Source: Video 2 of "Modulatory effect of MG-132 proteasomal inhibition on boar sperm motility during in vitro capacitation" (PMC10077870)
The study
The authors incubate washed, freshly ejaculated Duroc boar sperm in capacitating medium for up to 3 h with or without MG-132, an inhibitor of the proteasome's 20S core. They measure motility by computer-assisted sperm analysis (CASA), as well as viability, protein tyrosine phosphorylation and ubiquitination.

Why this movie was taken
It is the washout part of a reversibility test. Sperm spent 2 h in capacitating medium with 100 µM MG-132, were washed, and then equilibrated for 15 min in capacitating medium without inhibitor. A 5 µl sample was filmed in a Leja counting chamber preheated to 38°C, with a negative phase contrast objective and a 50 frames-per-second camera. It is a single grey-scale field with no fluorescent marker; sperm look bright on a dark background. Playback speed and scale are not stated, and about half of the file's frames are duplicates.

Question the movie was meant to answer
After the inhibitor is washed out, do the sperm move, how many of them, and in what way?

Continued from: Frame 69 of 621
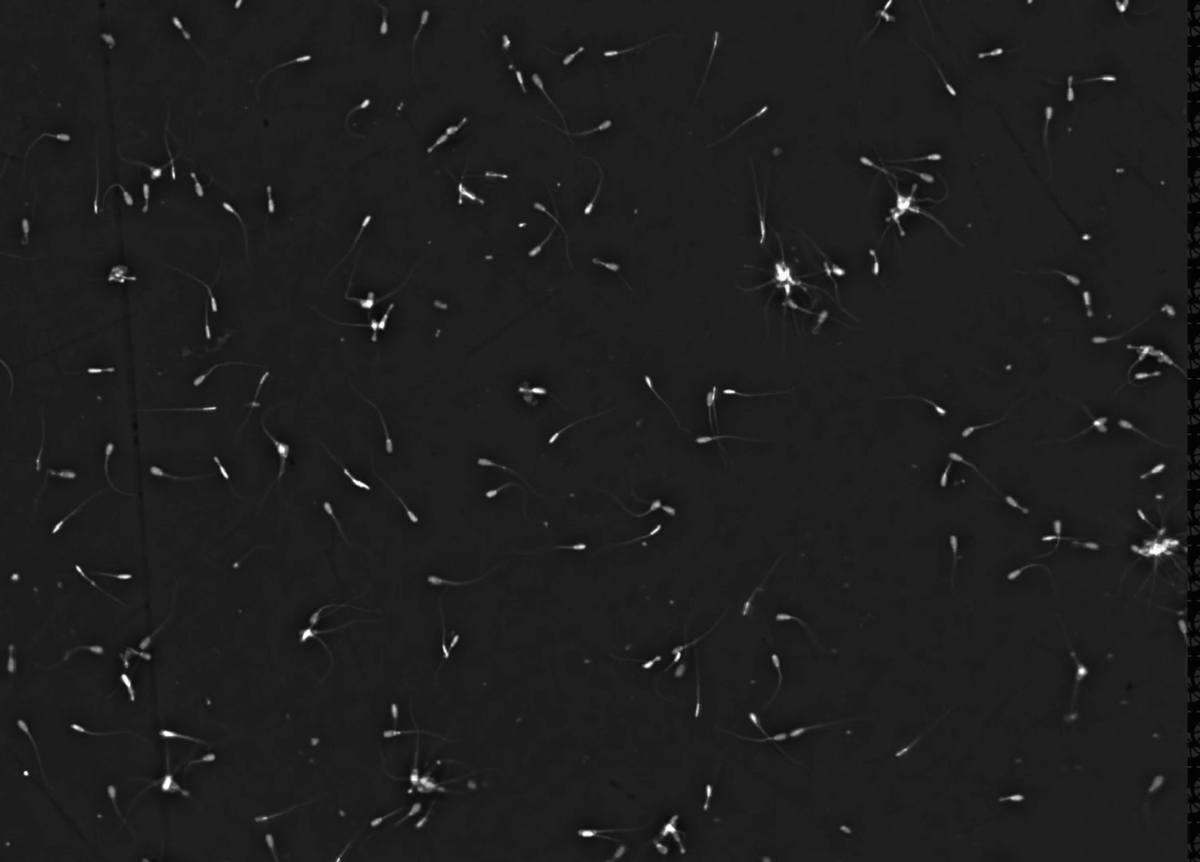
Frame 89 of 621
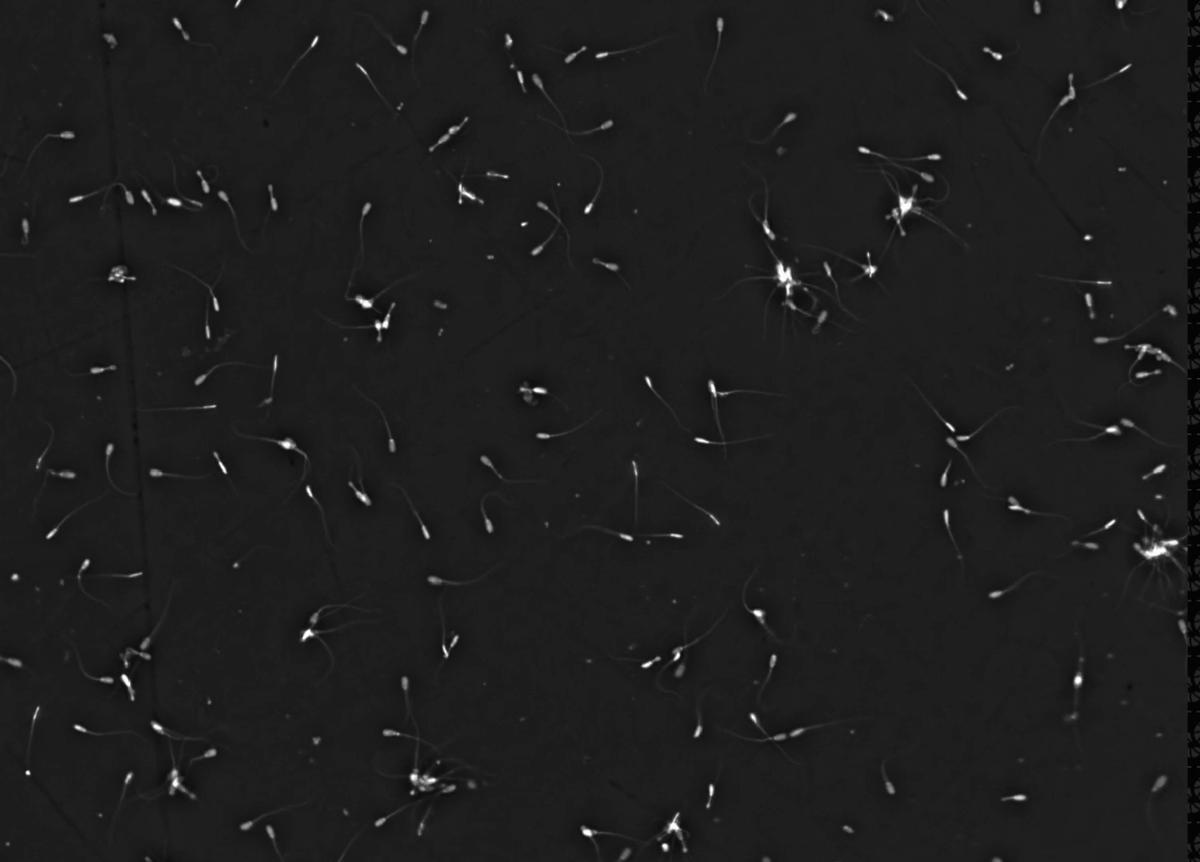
Free sperm swim through the same recording again, and several come together head-first, the step that could build new agglutinates. On the right, two swimmers approach from opposite sides until their heads nearly touch beside a third, slower cell, which itself creeps forward about a head length. Between the central rosettes, the two-tailed swimmer, probably a joined pair, travels about two head lengths to a nearly stationary cell and the heads now overlap. Further down, two more heads converge, and another swimmer turns back into a resting sperm.

Since the head leads, chance collisions at this density naturally bring heads together, so attraction need not be invoked. Boar sperm do form head-to-head rosettes during capacitation (PMC11911929), but only cells that stay joined would show adhesion. Contact is clearly reversible elsewhere: bunched sperm beside the row of cells at upper left have separated, one swimming off sideways.

A head-joined pair has turned without travelling far, as opposed or off-axis thrusts would do. Rigid single cells and rosette cores stay put, so motility remains mixed.

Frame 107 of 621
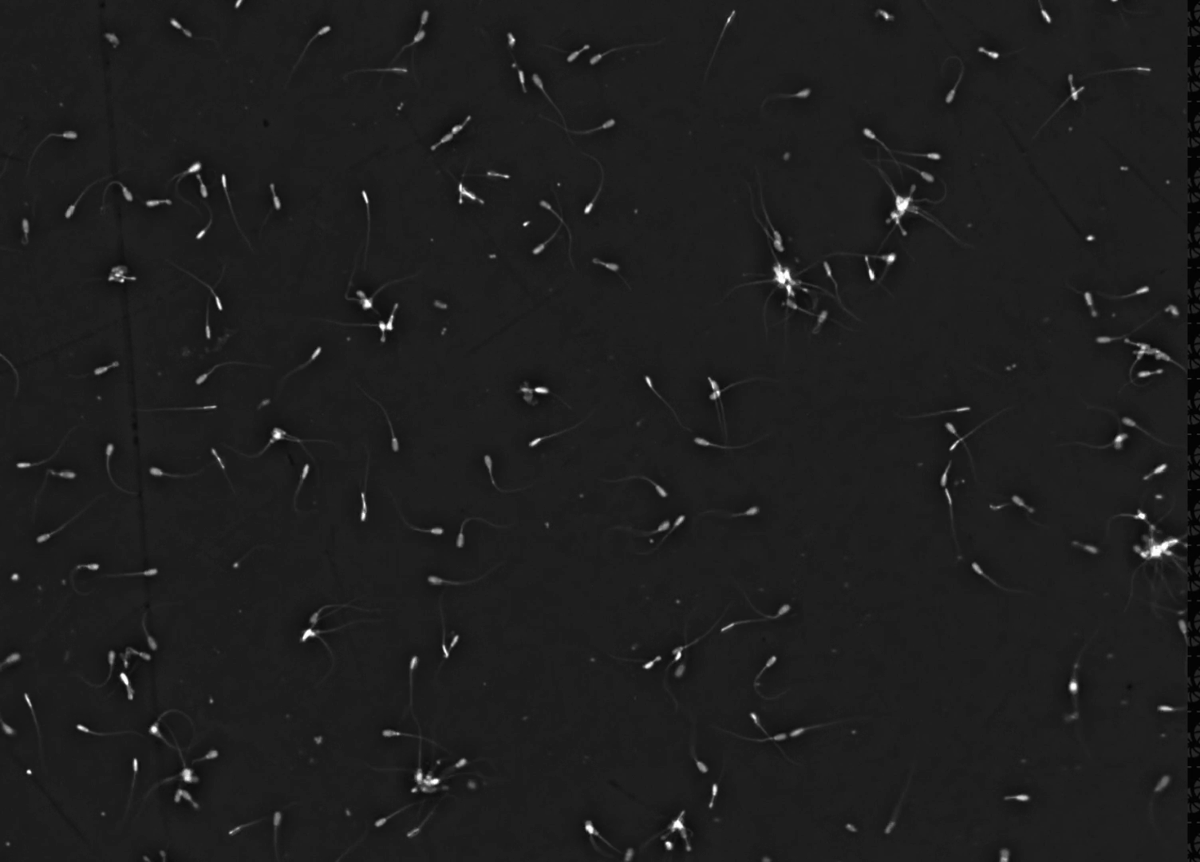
Free sperm continue to spend their thrust differently. In the left half, one moves steadily sideways by about one and a half head lengths while its head repeatedly swings between upward and sideways, as expected when strong tail bends rock the head. A neighbour below it swings its head and tail from side to side but travels only about a head length; asymmetric bending or weak sticking to the glass could explain that. On the right, another curves from sideways to obliquely upward.

Several of the meetings I raised as possible agglutination have come apart. Between the rosettes, the joined pair overlaps the stationary head for much of the interval and then slides past it, and one of the close heads on the right has moved past the others. In the upper-left row, two sperm swing apart in opposite directions. One contact does hold: near the centre, a beating sperm stays pressed against a stationary pair. Brief contact therefore often does not mean adhesion here, but some contacts last longer than others. Rosette cores and rigid single cells remain in place.

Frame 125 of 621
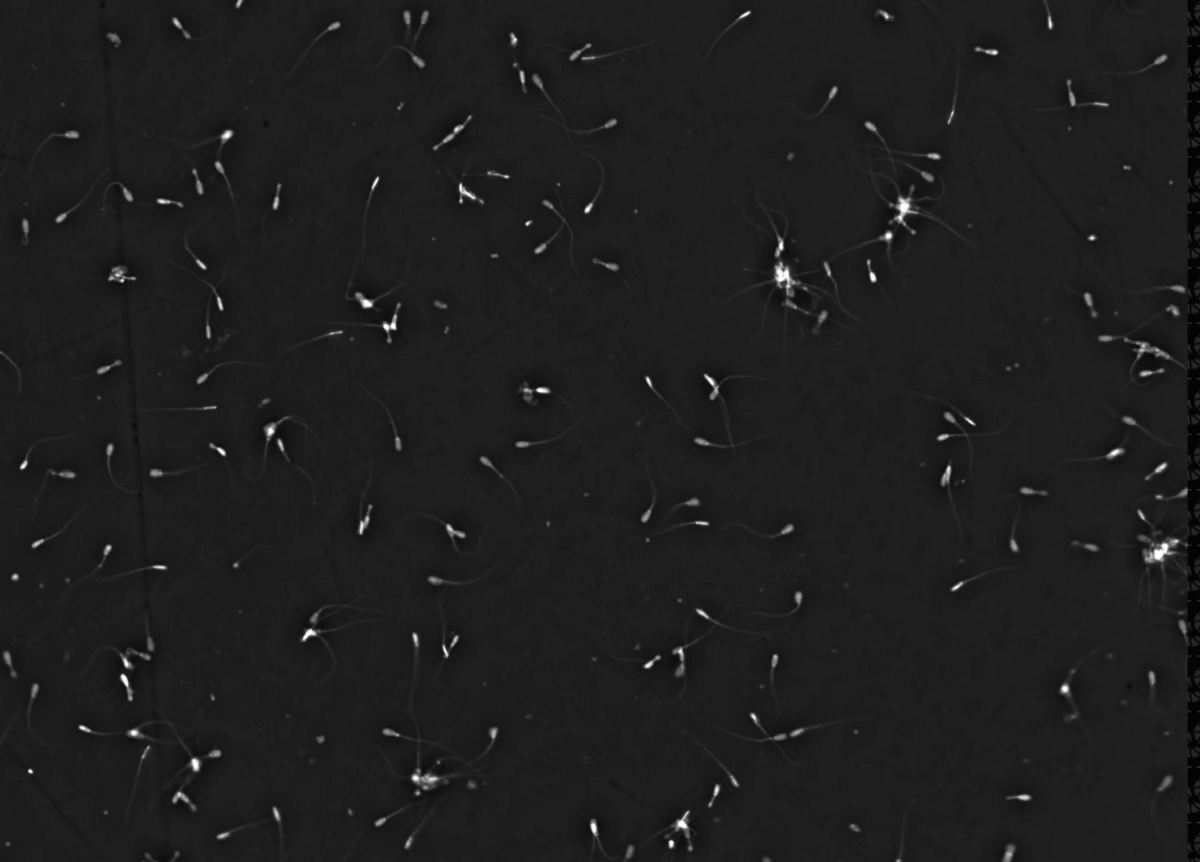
Swimming continues in a mixed population, and the free sperm are still reorienting with bent flagella. On the right, one leaves a stationary neighbour and travels about two to three head lengths as its C-shaped tail unfolds, while below it another swings from obliquely upward to obliquely downward and gains only about one head length. Asymmetric beating would explain both, although glass or neighbour contact may contribute. A third nearby cell curls and extends its tail with under a head length of progress, probably tethered.

Encounters continue in both directions. One swimmer meets a stationary sperm, lies alongside it and turns downward while they remain close. The two-tailed swimmer from between the rosettes creeps to the edge of the right one and is still touching it, so an already joined pair may be docking with a larger agglutinate; obstruction could hold it there too. In contrast, a sperm overlapping the bottom cluster swims outward; its head was already pointing away, so this probably was not release from adhesion. Rosette cores and many rigid cells hold their places.

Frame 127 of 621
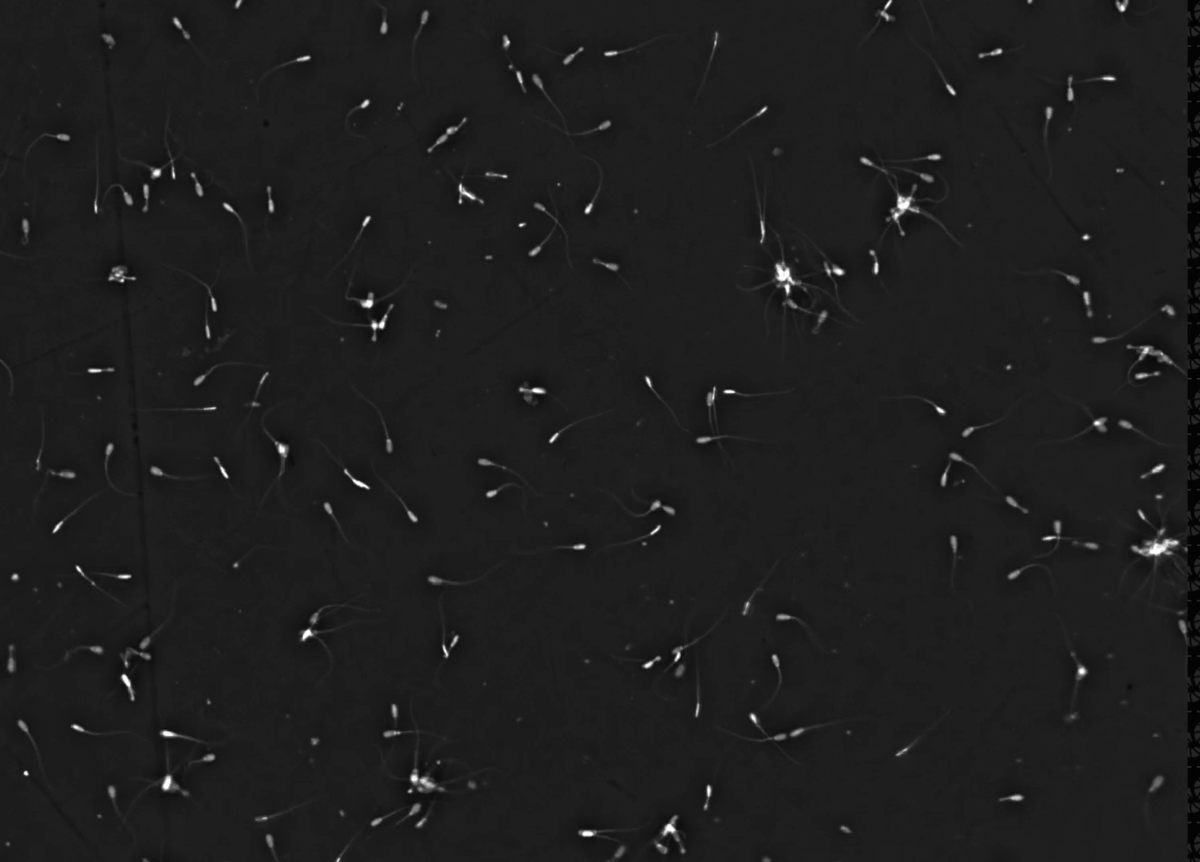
The sperm have not changed here: the file has jumped back again to the start of the same recording. The new arrangement is the starting one, and the previous frame shows where the cells finish. Swimmers begin in diverging directions with mostly gentle tail curves, so progressive-looking swimmers are common and widespread hyperactivation is not evident.

Several single cells with fixed curved tails, and the central rosette cores, hold the same place at both ends, as glass-bound cells or anchored clusters would. Other non-swimmers and debris differ by a slight shift in one direction, probably carried by weak flow over the pass. Against that drift, a small head-bound group left of centre moves about two head lengths and its tails point in new directions, fitting unbalanced beating.

The joined pair is back beside the left rosette, where it starts. Its absence from the right rosette's edge therefore says nothing about whether it would have stayed bound.

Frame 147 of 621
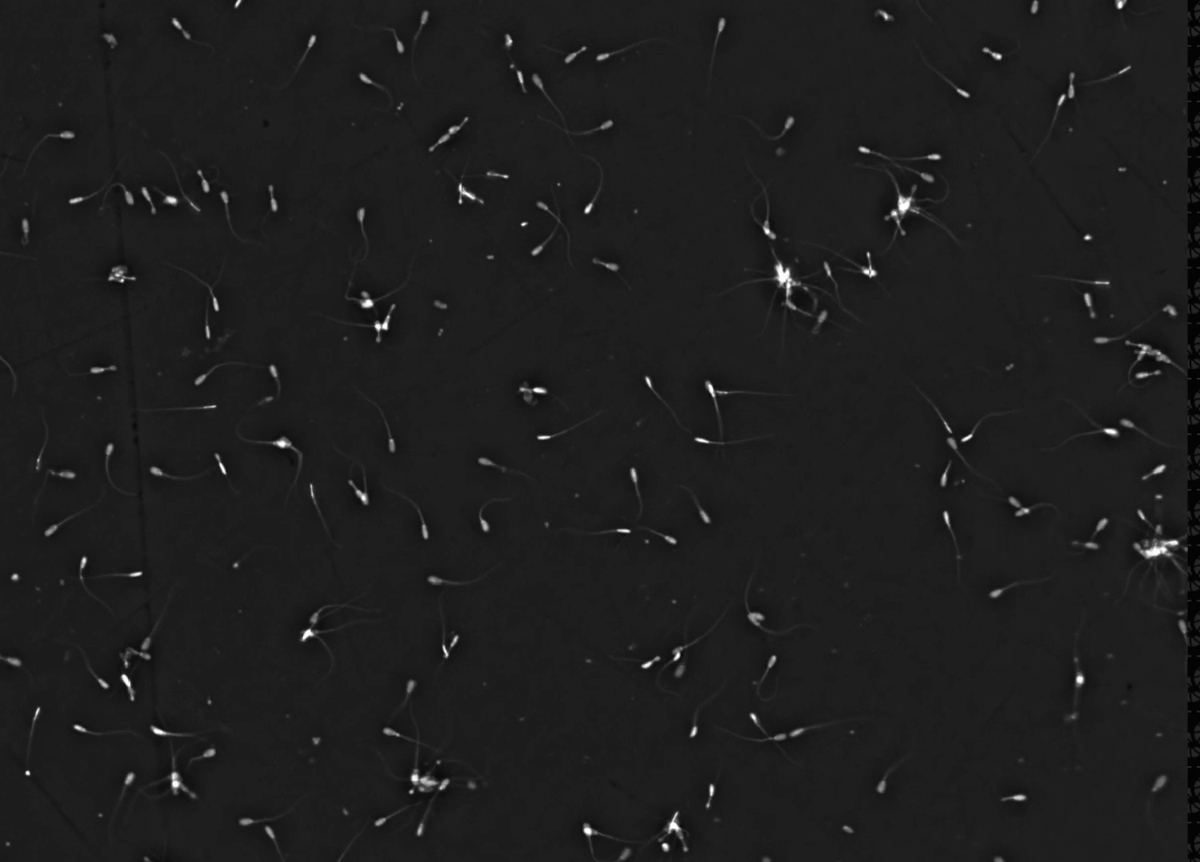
Free swimmers are meeting other sperm head-first at several sites, supplying contacts from which agglutinates could grow. The two-tailed swimmer that starts at the left rosette's edge moves away from it, and its head now overlaps that of a stationary neighbour. On the right, two swimmers converge beside a third, slow cell, and another curves left into a motionless sperm, where it stays over the last frames. Below the rosettes, two free swimmers meet with heads overlapping and tails spread apart. These are the meetings of earlier passes seen again, so they are candidates for adhesion, not further cases of it.

Other flagella keep beating with less forward gain. Just above the left rosette, two sperm lie together with their tails trailing side by side; they swing and bend those tails while their heads barely advance. On the lower right, another's tail alternates between curved and nearly straight as its head rocks and moves only about one head length. Rosette cores and many rigid cells remain in place.

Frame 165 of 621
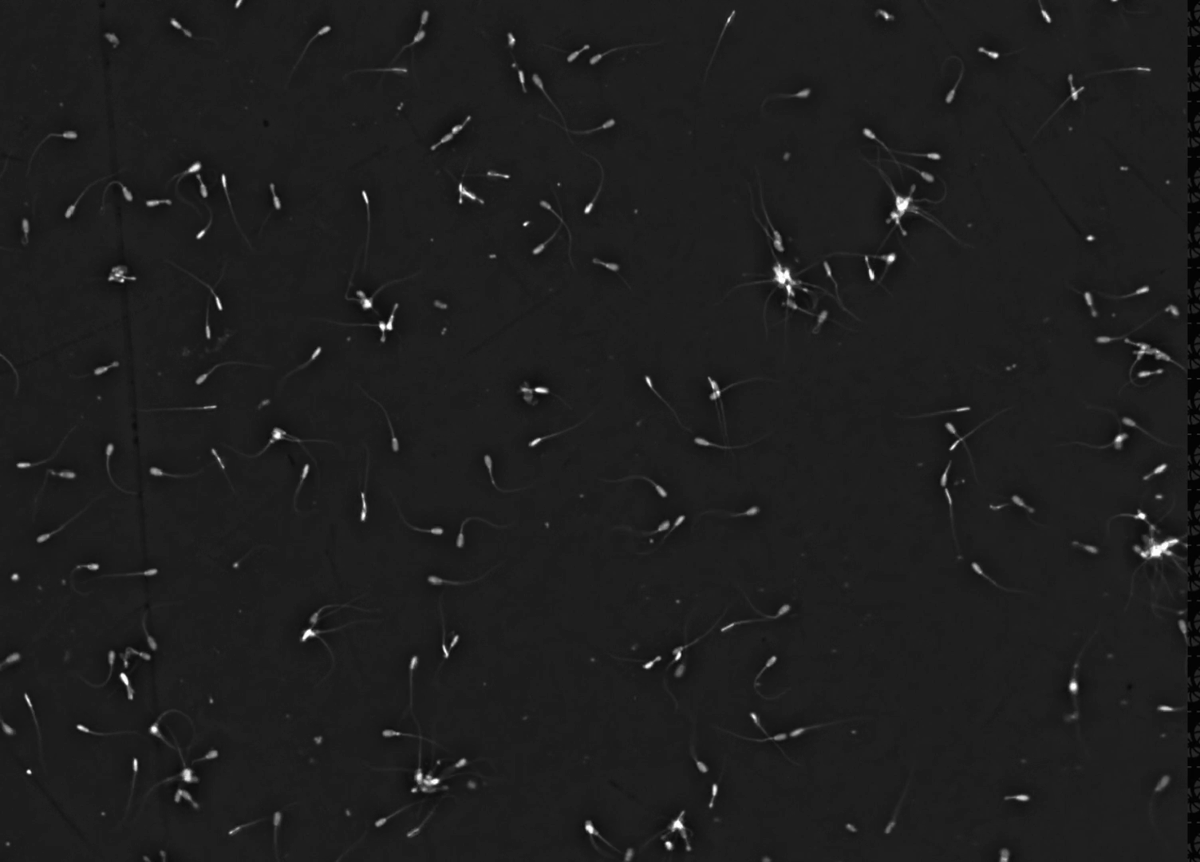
Most of the meetings I flagged as possible adhesion turn out to be crossings between motile sperm. Below the rosettes, the two overlapping heads slide past each other and end up apart, tails trailing. The joined pair overlapping a stationary cell between the central rosettes also slides past it, by about a head length. In the right-hand trio, one swimmer crosses and leaves sideways, while the other stays close to the slow cell.

The swimmer that ran into a motionless sperm farther right remains in contact and is a better adhesion candidate, although simple obstruction could hold it there too. Just above the left rosette, the two sperm lying together roll and shift about a head length toward the core, so they are swimming slowly rather than fixed.

A head-joined group near the centre sweeps one tail from nearly straight into a loop and back out without leaving, showing that bound flagella still bend actively. Rosette cores and rigid cells persist.

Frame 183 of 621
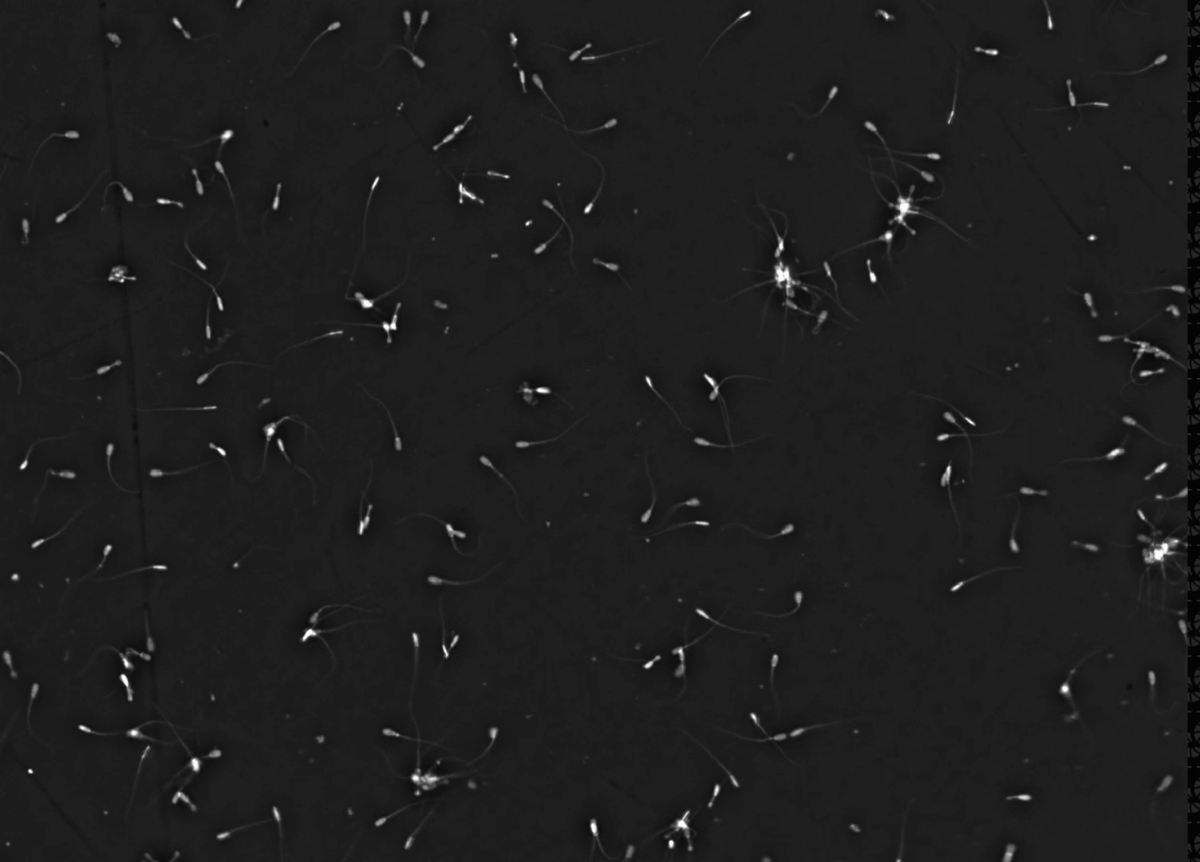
The free sperm keep swimming, and several encounters separate rather than bind. On the right, a swimmer touching a motionless cell, the one I favoured for adhesion, slips past it, turns downward and travels two to three head lengths away, so it had been briefly obstructed or crossing. Below it, another turns from obliquely upward to obliquely downward through a hooked tail bend but gains only about a head length, as an asymmetric beat would produce.

Clusters exchange cells with their surroundings. A sperm whose head already pointed out of the bottom cluster moves outward, while the joined pair between the central rosettes creeps steadily to the edge of the right one and is touching it at the end, a possible recruit. The two sperm above the left rosette likewise close on its edge.

Near the right-hand margin, a flagellum sweeps through a deep C and back while its head merely rocks beside a still neighbour, suggesting tethering. Rosette cores and many rigid cells hold their places.

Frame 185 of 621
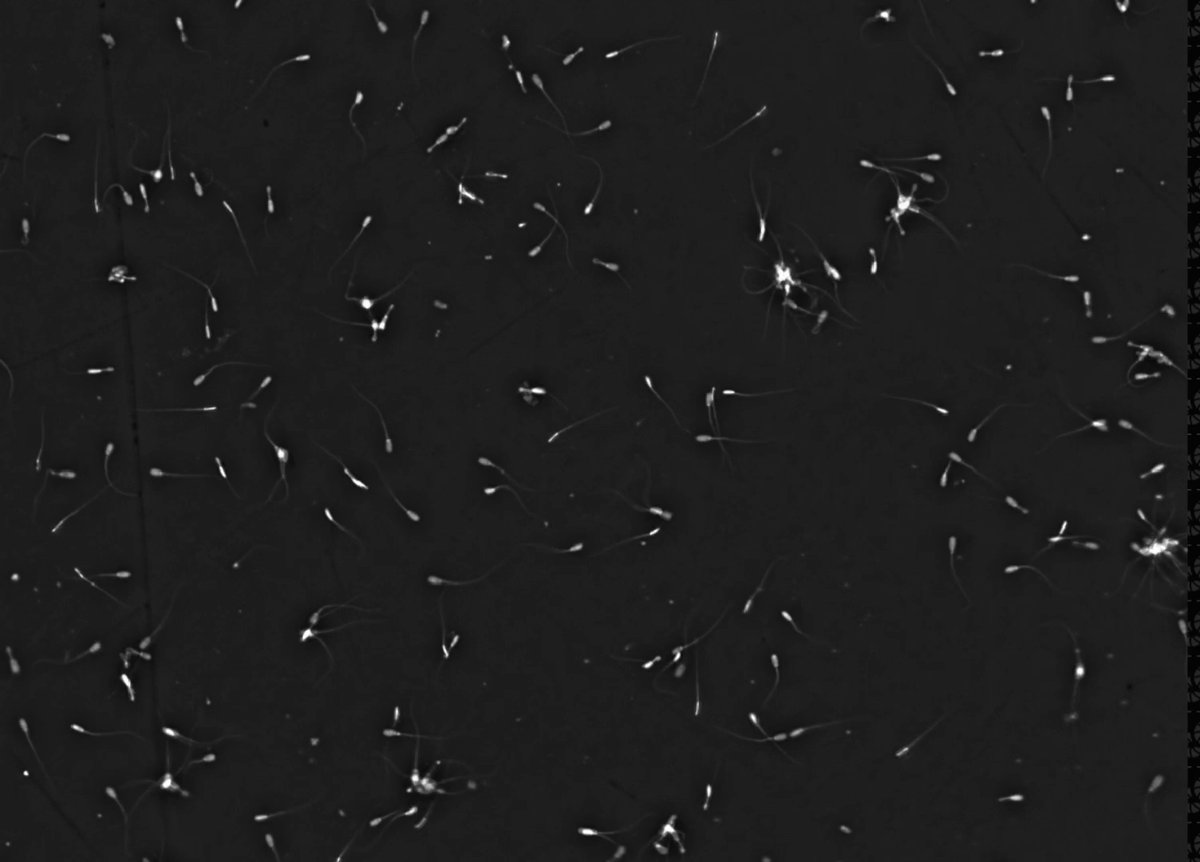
The sperm do not disperse at this step: it is another return to the start of the same recording, which comes round about every 58 frames of the file. The rearranged swimmers are their starting positions. They point in diverging directions, mostly with gentle bends, so motility without clear widespread hyperactivation is what the pass shows.

Contacts that vanish across the jump have been reset rather than broken. What the two frames can compare is the start and end of one swim. A small splayed-tail group and a V-shaped pair in the lower left half have the same arrangement at both, so they stay attached to each other or the glass for at least that time.

Debris and some non-swimmers differ by a slight shift in one direction, as weak flow would carry them. Another small head-bound group moves about two head lengths against that drift and reorients its tails, fitting unbalanced beating. Several rigid single cells stay exactly in place, probably stuck.

